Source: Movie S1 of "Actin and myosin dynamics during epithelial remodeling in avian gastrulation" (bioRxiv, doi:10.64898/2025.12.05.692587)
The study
The authors made transgenic quail lines reporting actin and myosin, and film living embryos cultured outside the egg to follow both proteins while epithelial cells change shape, divide, rearrange or leave the epithelium around gastrulation.

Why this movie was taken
It is part of the basic description of untreated cells in the centre of the epiblast at stage EGK XI, before the large-scale tissue flows of gastrulation. Embryos express Myosin-tdTomato (magenta; myosin regulatory light chain MYL9) and LifeAct-mNeonGreen (green; F-actin); overlap looks white. There are two columns: left, cells chosen to examine apical actomyosin; right, a cell division. Rows from top to bottom: merge, myosin channel, actin channel. White arrowheads mark the cells of interest. Confocal imaging (Zeiss LSM 980, fast Airyscan 2), 6.55 s per frame; the printed clock (h:min:s) runs from 00:00:00 to 00:39:29. Scale bar 5 µm. The last few frames of the file may be repeats.

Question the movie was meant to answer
How are actin and myosin distributed over time in epiblast cells at this stage, both at the apical surface and during division, and how does this relate to cell shape and contacts?

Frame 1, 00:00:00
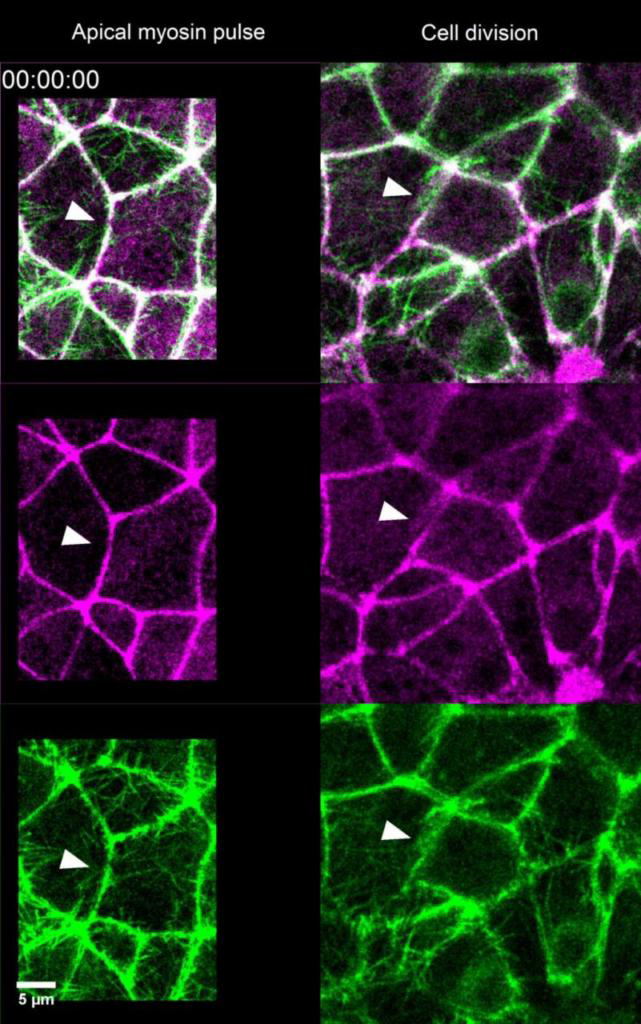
The quail epiblast is a sheet of epithelial cells joined near their apical surface by adherens junctions. Non-muscle myosin II pulls on actin filaments there: junctional actomyosin tensions cell borders, while a medial apical network can draw the surface inward. In dividing cells the same proteins form the cortex and the cytokinetic ring. The movie asks how these pools are redistributed, and what happens to cell shape and contacts, before gastrulation flows begin.

At the start, most myosin sits in continuous belts along the contacts and concentrates at vertices, where several belts meet. F-actin shares these belts but also forms fine filaments and tufts across the apical surfaces, probably including protrusions or microvilli, so much of the actin carries little detectable myosin. In the apical example, medial myosin differs between neighbours: the cell just across the marked contact has a speckled haze, while the one on the arrowhead side is darker. Whether that haze is an early pulse or a steady difference needs later frames.

In the division example, the cells around the marked contact are still polygonal, with no furrow or ring. Actin is broad and ragged along that contact, while myosin is thin. The compact, myosin-rich mass nearby could be a rounded or leaving cell, but one frame cannot settle this.

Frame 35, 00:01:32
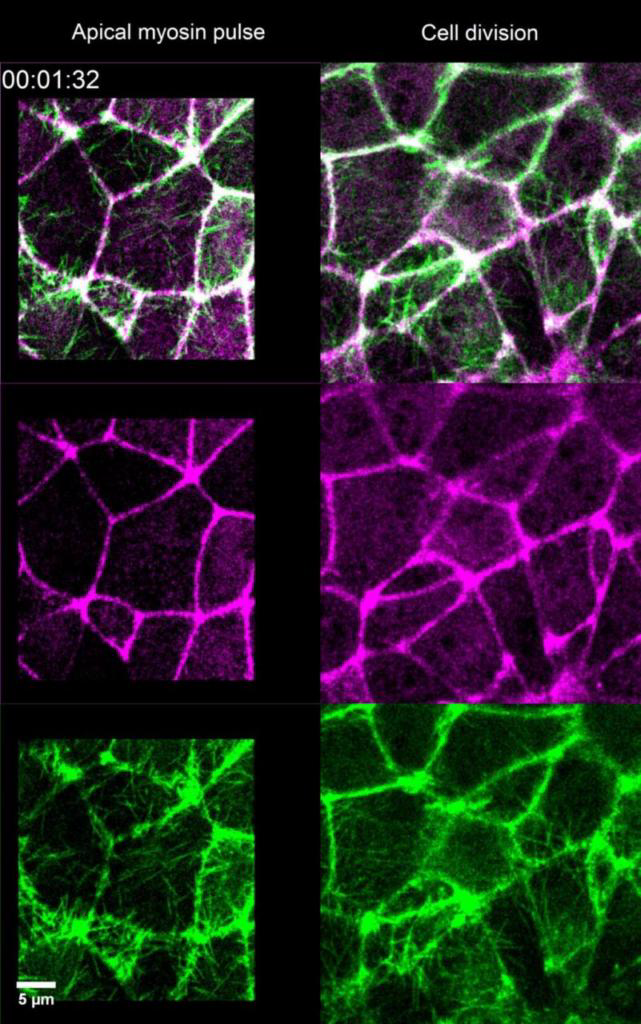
The central apical cell is coming out of a weak medial myosin pulse. A brighter myosin patch lies under part of its surface at about 00:33, when its apical area is smallest. By 01:32 its medial myosin has fallen by about a third, and the apex has widened by roughly 7%, to about 190 µm². Relaxation after a brief contraction fits this, and the neighbour across the marked contact narrows slightly meanwhile. Small area fluctuations driven by medial myosin pulses are known in other epithelia, such as the fly amnioserosa (PMC4656187). The cell's apical F-actin also rearranges, so that it now carries thin oblique filaments while its vertices stay connected. The marked contact keeps a thin myosin belt while its F-actin becomes sparse and patchy, through local disassembly or a small focal shift.

In the division example, the pentagonal cell beside the marked contact has gained diffuse actin and myosin across its previously darker interior. This probably reflects mitotic cortex, making it the likely divider, although its outline remains angular and shows no furrow. A change in the depth being imaged could contribute.

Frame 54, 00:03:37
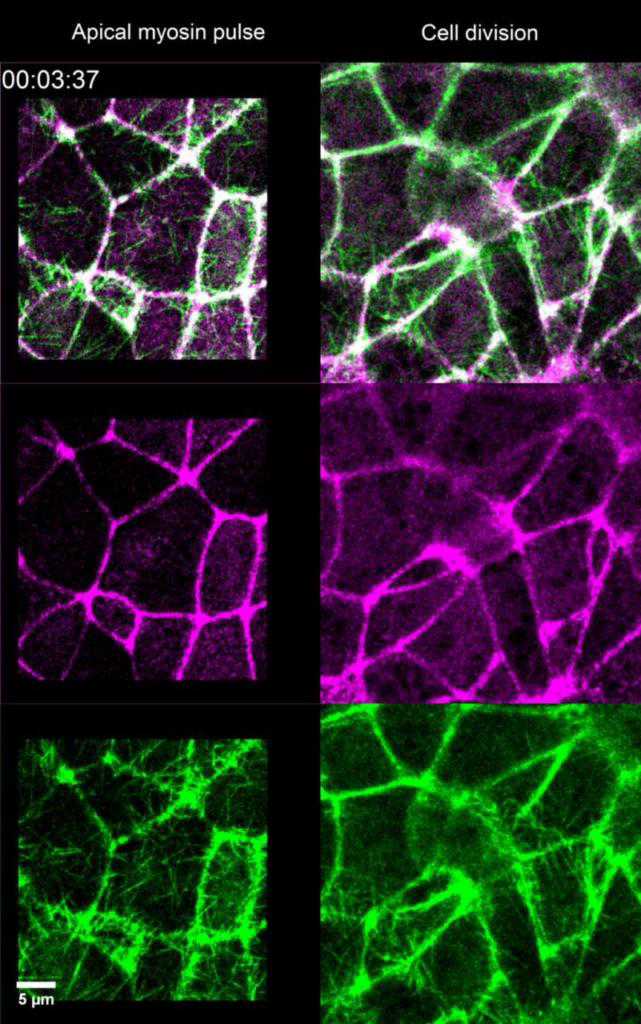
The pentagonal cell is now dividing: it has shifted myosin from its whole outline to two opposite flanks, probably the two sides of an early contractile ring. Myosin thickens first along one flank at about 02:38, then on the opposite flank, and both are strong by 03:37. Meanwhile the belt and vertex at one end fade in myosin, and that end bulges as a rounded, actin-lined cap into the large neighbour. This fits anaphase: in other animal cells, spindle signals activate RhoA at the equator while the poles stay softer, so the cell lengthens. The furrow has barely begun, and chromosomes are unlabelled.

In the apical example, the central cell goes through another weak pulse: medial myosin rises again at about 02:00 as the apex narrows by about 4%, then falls as the apex recovers by 03:00. The small cell below it behaves differently. Its apex shrinks by about 12%, from 33 to 29 µm², drawing in its pointed lower tip as apical F-actin builds up, without a matching rise in medial myosin. Junctional pulling could therefore contribute more than a medial pulse.

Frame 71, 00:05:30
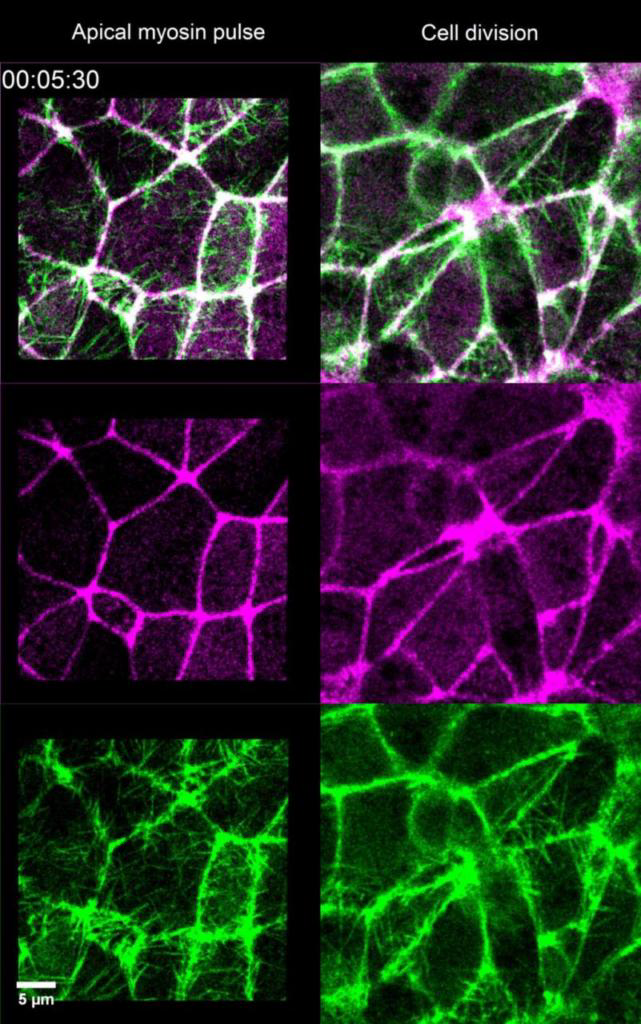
The dividing cell's contractile ring is closing quickly, which confirms that the two myosin-rich flanks were opposite sides of one furrow. They advance toward each other, the flank beside the narrow wedge-shaped neighbour travelling farther, meet between about 04:40 and 05:00, and have merged into one dense mass by 05:30. The last several micrometres close in roughly a minute. Myosin crowds into this mass more strikingly than F-actin, which remains along the joining belts. In the worm embryo, constriction is coupled to loss of ring components (PMC6063732), and something similar may apply to the actin here.

The ring appears to pull on its neighbours: their belts now radiate straight from it, so adhesion probably holds during ingression. On the cap side, the cell's old border with its upper neighbour, faint during early furrowing, is again myosin-lined and runs to the ring. On the other side, a thin hazy strip remains between the ring and the cell's original far belt. These are probably the apical edges of the two daughters. Abscission cannot be judged.

In the apical example, the central cell's area is nearly steady, while the small cell stays contracted at about 27–29 µm² and its apical F-actin keeps rising.

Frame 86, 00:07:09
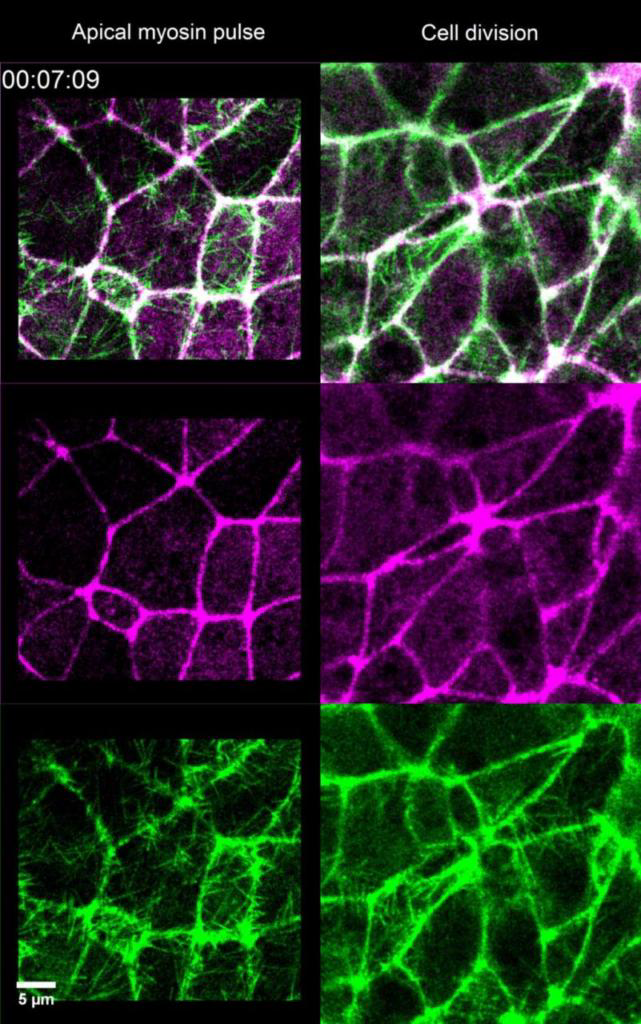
The contractile ring has finished its fast closure and is now condensing into a compact knot, with a small apical profile taking shape on each side of it. The broad myosin smear shrinks to a small star, while neighbouring belts stay attached and nearly straight. The contacts therefore appear to hold as the ring is tidied away, though a slight focal shift could sharpen the knot. A midbody may lie here, but neither marker identifies it and abscission remains unseen.

On the cap side, crisp borders enclose a narrow dark compartment between the actin-lined arc and the upper border. Opposite, the hazy strip between the ring and the original far belt opens into a small rounded outline with faint myosin by 07:09. Both lie inside the territory of the cell that divided, on opposite sides of its ring, so they are probably the two daughters' apical surfaces. The arc may be one daughter's rounded body bulging below the junctions.

In the apical example, the central cell narrows by about 5% by 07:09, a weak fluctuation. Its small neighbour reaches its smallest and roundest apex, about 27 µm², at around 06:00–06:30, after losing over a fifth of its starting area, then begins to reopen.

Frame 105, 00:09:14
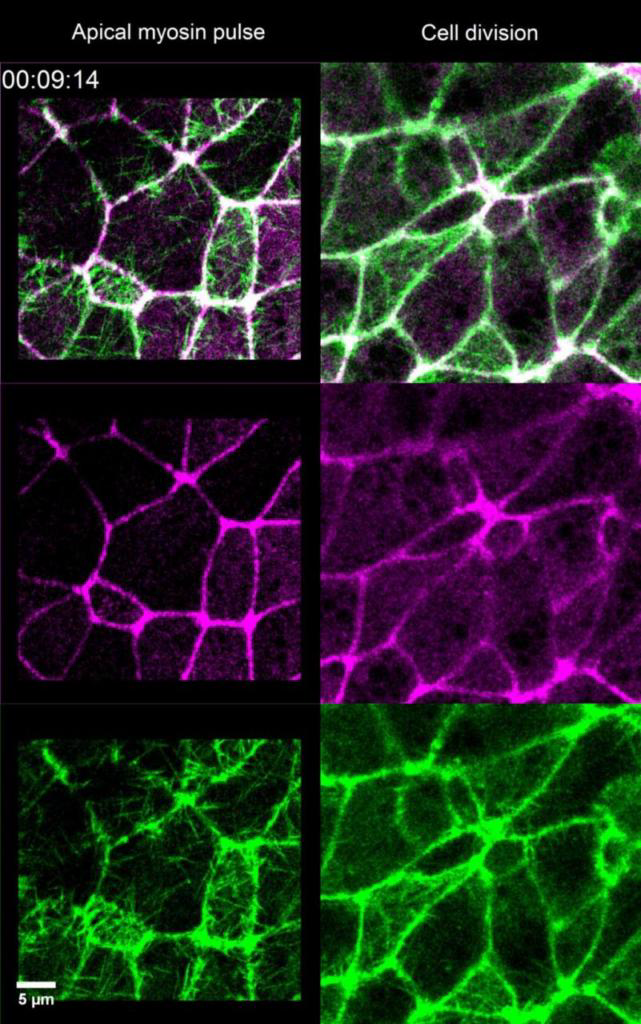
The division site is settling into a multicellular junction as the contractile ring's remnant is dismantled. The myosin knot keeps thinning and dimming, while F-actin stays strong on the borders that converge there. Myosin also fades along many surrounding belts, so bleaching or a focal shift may exaggerate the loss.

Beside the knot, the small rounded outline gains a continuous rim of actin and myosin and becomes a distinct profile about 4–5 µm across, as expected of a daughter's apex re-forming. The upper compartment across the knot, probably the sister's apex, stays narrow, and both now cover a similar 20–26 µm². Neither marker shows lineage directly. The dark slit between two belts at the furrow's flank, already present before cleavage, opens into a lens, suggesting that a neighbour squeezed during furrowing is relaxing.

In the apical example, the central cell loses about 40% of its medial myosin as its apex widens by about 7%, the same inverse relation as in its earlier pulses, although belts dim too. The small cell re-expands from 29 to 33 µm² and becomes more angular, so its constriction was reversible. It carries dense apical actin but falling medial myosin.

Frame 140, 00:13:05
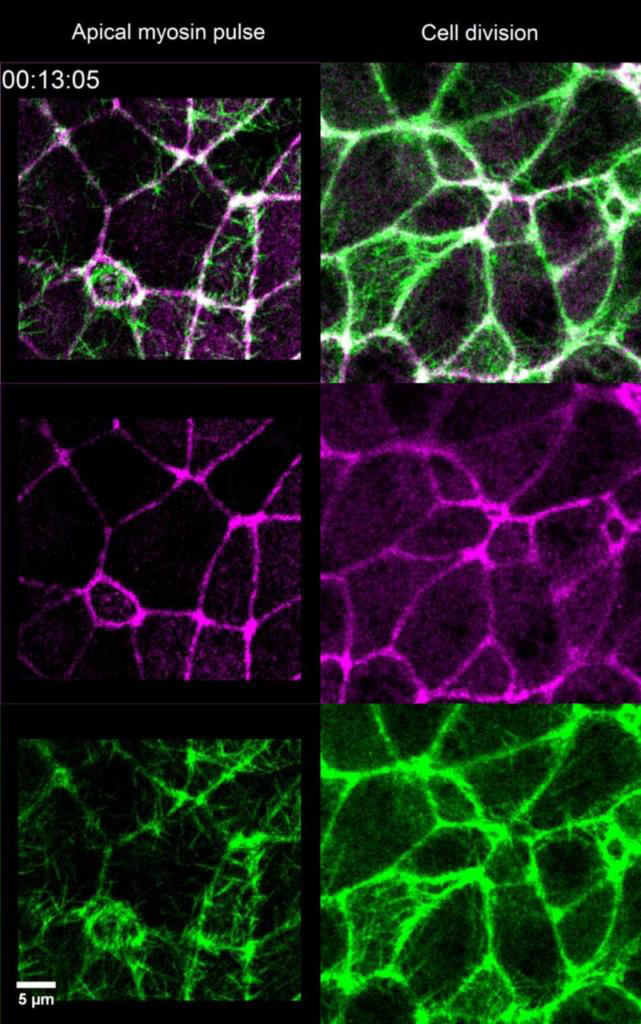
The contractile ring's remnant is resolving from one knot into separate junctions, and neighbours are moving in between the two probable daughters. By 13:05 myosin lies in two clusters joined by a short contact, about 3–4 µm long. Along it the lens-shaped cell and the large upper neighbour, which lay on opposite flanks of the furrow, now meet, separating the small profile from the upper compartment. In chick epiblast, neighbours are known to intercalate between daughters after division (PMC7511600), and this looks like that process beginning. Both daughter profiles grow in parallel, each to about 34 µm², and the small one becomes polygonal, although its far border has weakened. The actin-lined cap largely fades, through cortical relaxation or loss from the focal plane. An adjacent cell builds a dense apical actin mesh without matching myosin. The separate small ring across the neighbouring cell narrows, possibly by apical constriction.

In the apical example, the small cell rounds again, but its area stays near 32–33 µm² and its medial myosin only flickers, so this is a shape change more than a constriction. The narrow cell's end contact shortens as myosin concentrates there, which fits junctional contraction. The central cell stays wide with low medial myosin.

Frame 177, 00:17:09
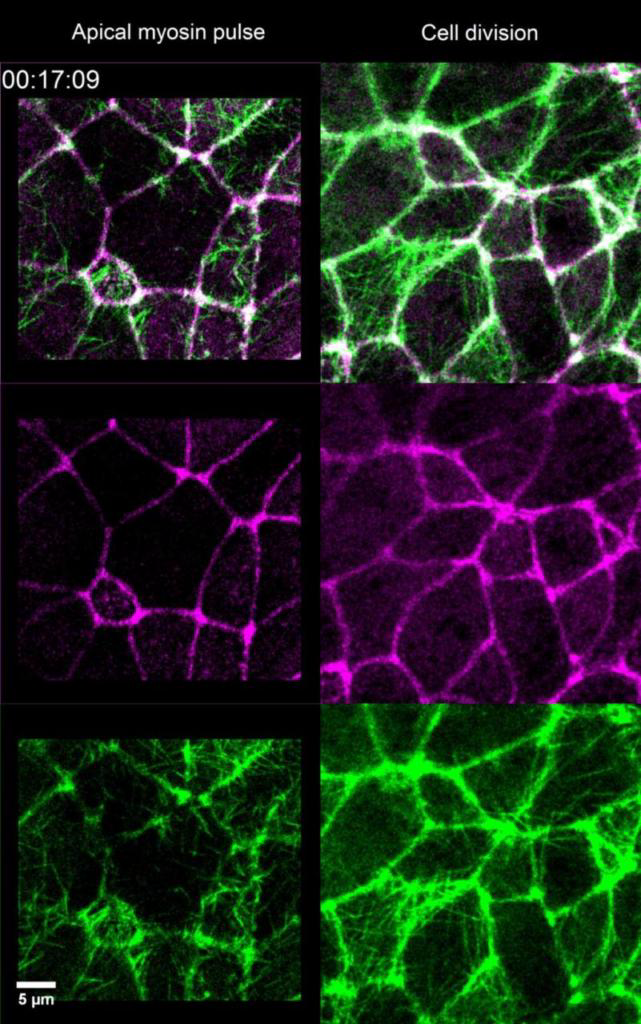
The division site is rebuilding a normal apical junction network while both probable daughters expand. The small polygonal profile grows by about half, to roughly 53 µm². Its weak far border recovers a continuous myosin and F-actin belt by about 14:24–15:10, then straightens. The upper compartment, the probable sister, widens from about 34 to 47 µm² over the same minutes. The lens-shaped cell and the upper neighbour still share a short contact between them, so the two daughters do not come together as they enlarge. Myosin also sharpens along contacts with neighbouring cells, perhaps as junctional tension returns, though a focal shift could sharpen several belts together. This matched growth on either side of the old ring strengthens the case that both are daughters. F-actin mesh persists in the adjacent cell with little matching myosin, so it need not be strongly contractile.

The separate small ring reopens into a triangle, so its earlier narrowing was not sustained apical constriction.

The apical example can be followed only to about 14:50, after which its image is held. Until then the small cell dips briefly to about 30 µm² and recovers. The narrow cell's end contact loses its dense myosin without collapsing, which suggests brief, local junctional contraction.

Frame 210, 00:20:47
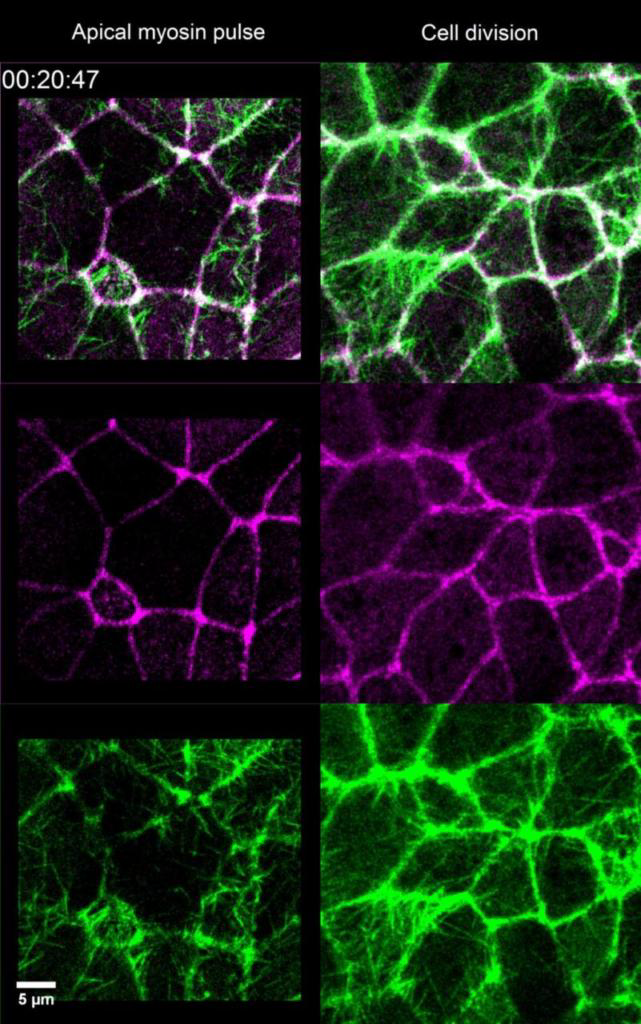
The small polygonal profile beside the former ring is expanding its apical surface, from about 53 to 72 µm², as its borders lengthen and continuous actin and myosin belts stay intact. The upper compartment across the old ring also widens, to nearly 60 µm² by about 20:14. This is what two post-mitotic daughters regaining apical area would do, and neighbours remain in contact between them. The ring remnant no longer stands out: its myosin has dropped to nearly belt level, while F-actin still converges there as a multicellular vertex.

Away from that vertex, contraction continues. Just after 20:14, within half a minute, a myosin-rich border crosses the upper compartment's near side, relatively poor in F-actin, and its open area shrinks to about 50 µm². This could be a fast local contraction or a fold entering the focal plane. The separate triangular cell rounds up and fills with F-actin, so its area seems to fluctuate.

The apical example is a held image, with even its fine filaments motionless, so its stability is not biological.

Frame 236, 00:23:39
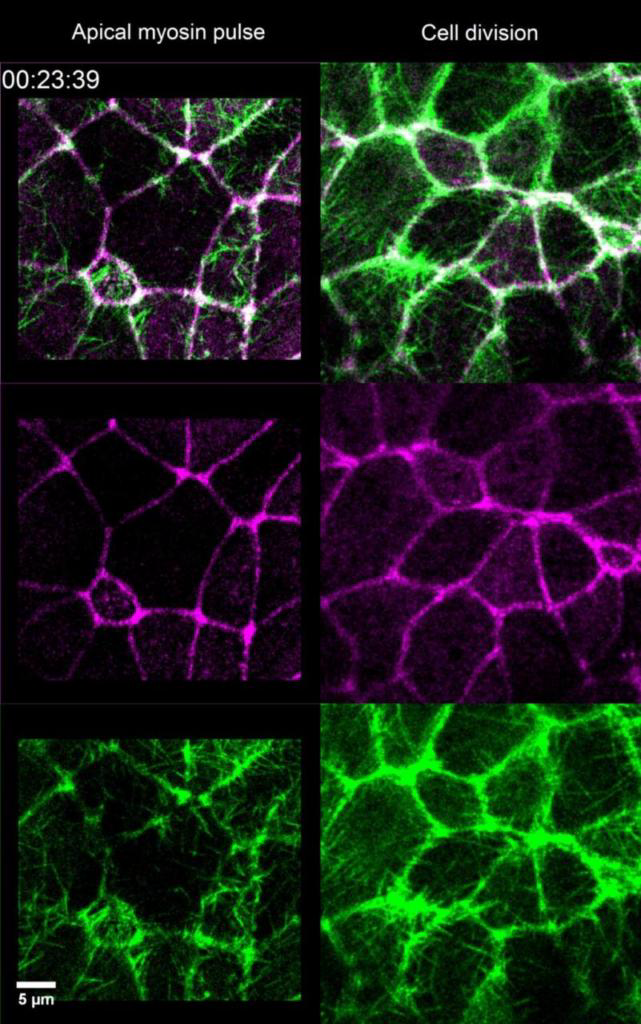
The upper compartment, probably one daughter's apex, reverses its abrupt shrinkage. The myosin-rich border crossing it gives way to a diffuse haze at about 21:13 to 21:46, and by 22:13 the cell has a wide polygonal outline, near 60 µm², that then holds. This rules out sustained constriction. The cell may have contracted briefly and then relaxed, but a fold or tilted cortex passing through the focal plane would also explain a line becoming a haze. Its medial myosin persists to 23:39 without renewed shrinkage.

The junctions beside the former ring are being remodelled. The contact between the lens-shaped cell and the upper neighbour lengthens, and the two probable daughters now lie about 4 µm apart, so the neighbours' intercalation between them is becoming firmer. Myosin, which had fallen to nearly belt level, re-concentrates as the compact vertex spreads into a short, thick bar. The small polygonal profile tapers toward that bar while keeping a broad far side. Local junctional tension could draw in this end, though the adhesions evidently hold. The separate triangular cell flattens again, another area fluctuation. Dimming belts in the lower cells suggest a focal drift, limiting area comparisons.

The apical example remains a held image.

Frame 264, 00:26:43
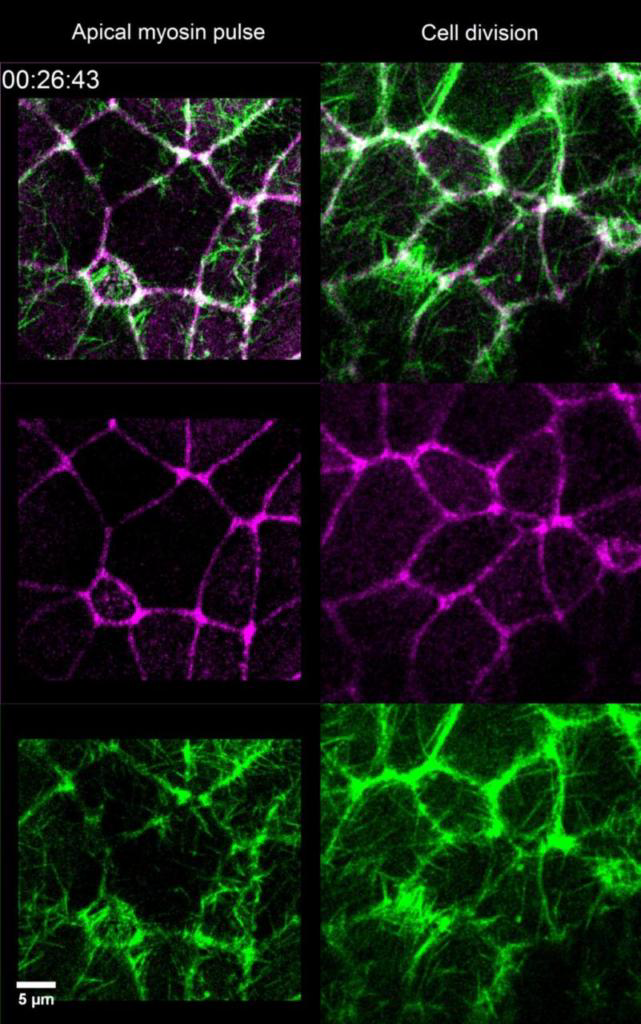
The junction beside the former ring is rearranging again. The thick myosin bar draws into a compact, actin-rich vertex at one end, leaving a thinner contact to the next vertex. Most of this happens between about 24:38 and 26:10. Myosin may be flowing along the belt toward the vertex, or being lost from the bar while the vertex keeps its share. Either way, the bar was transient, so it did not mark a lasting rise in tension. The small polygonal profile still tapers toward this site, and its side borders keep myosin.

The upper compartment loses its medial haze and becomes rounder behind crisp belts, further evidence against sustained constriction. The separate triangular cell fills with F-actin and some myosin, either as its apex contracts again or as its apical cap enters the plane.

Focal drift limits these readings: lower belts fade in both markers, including the profile's far border, while short apical filaments stand out elsewhere.

The apical example remains a held image.

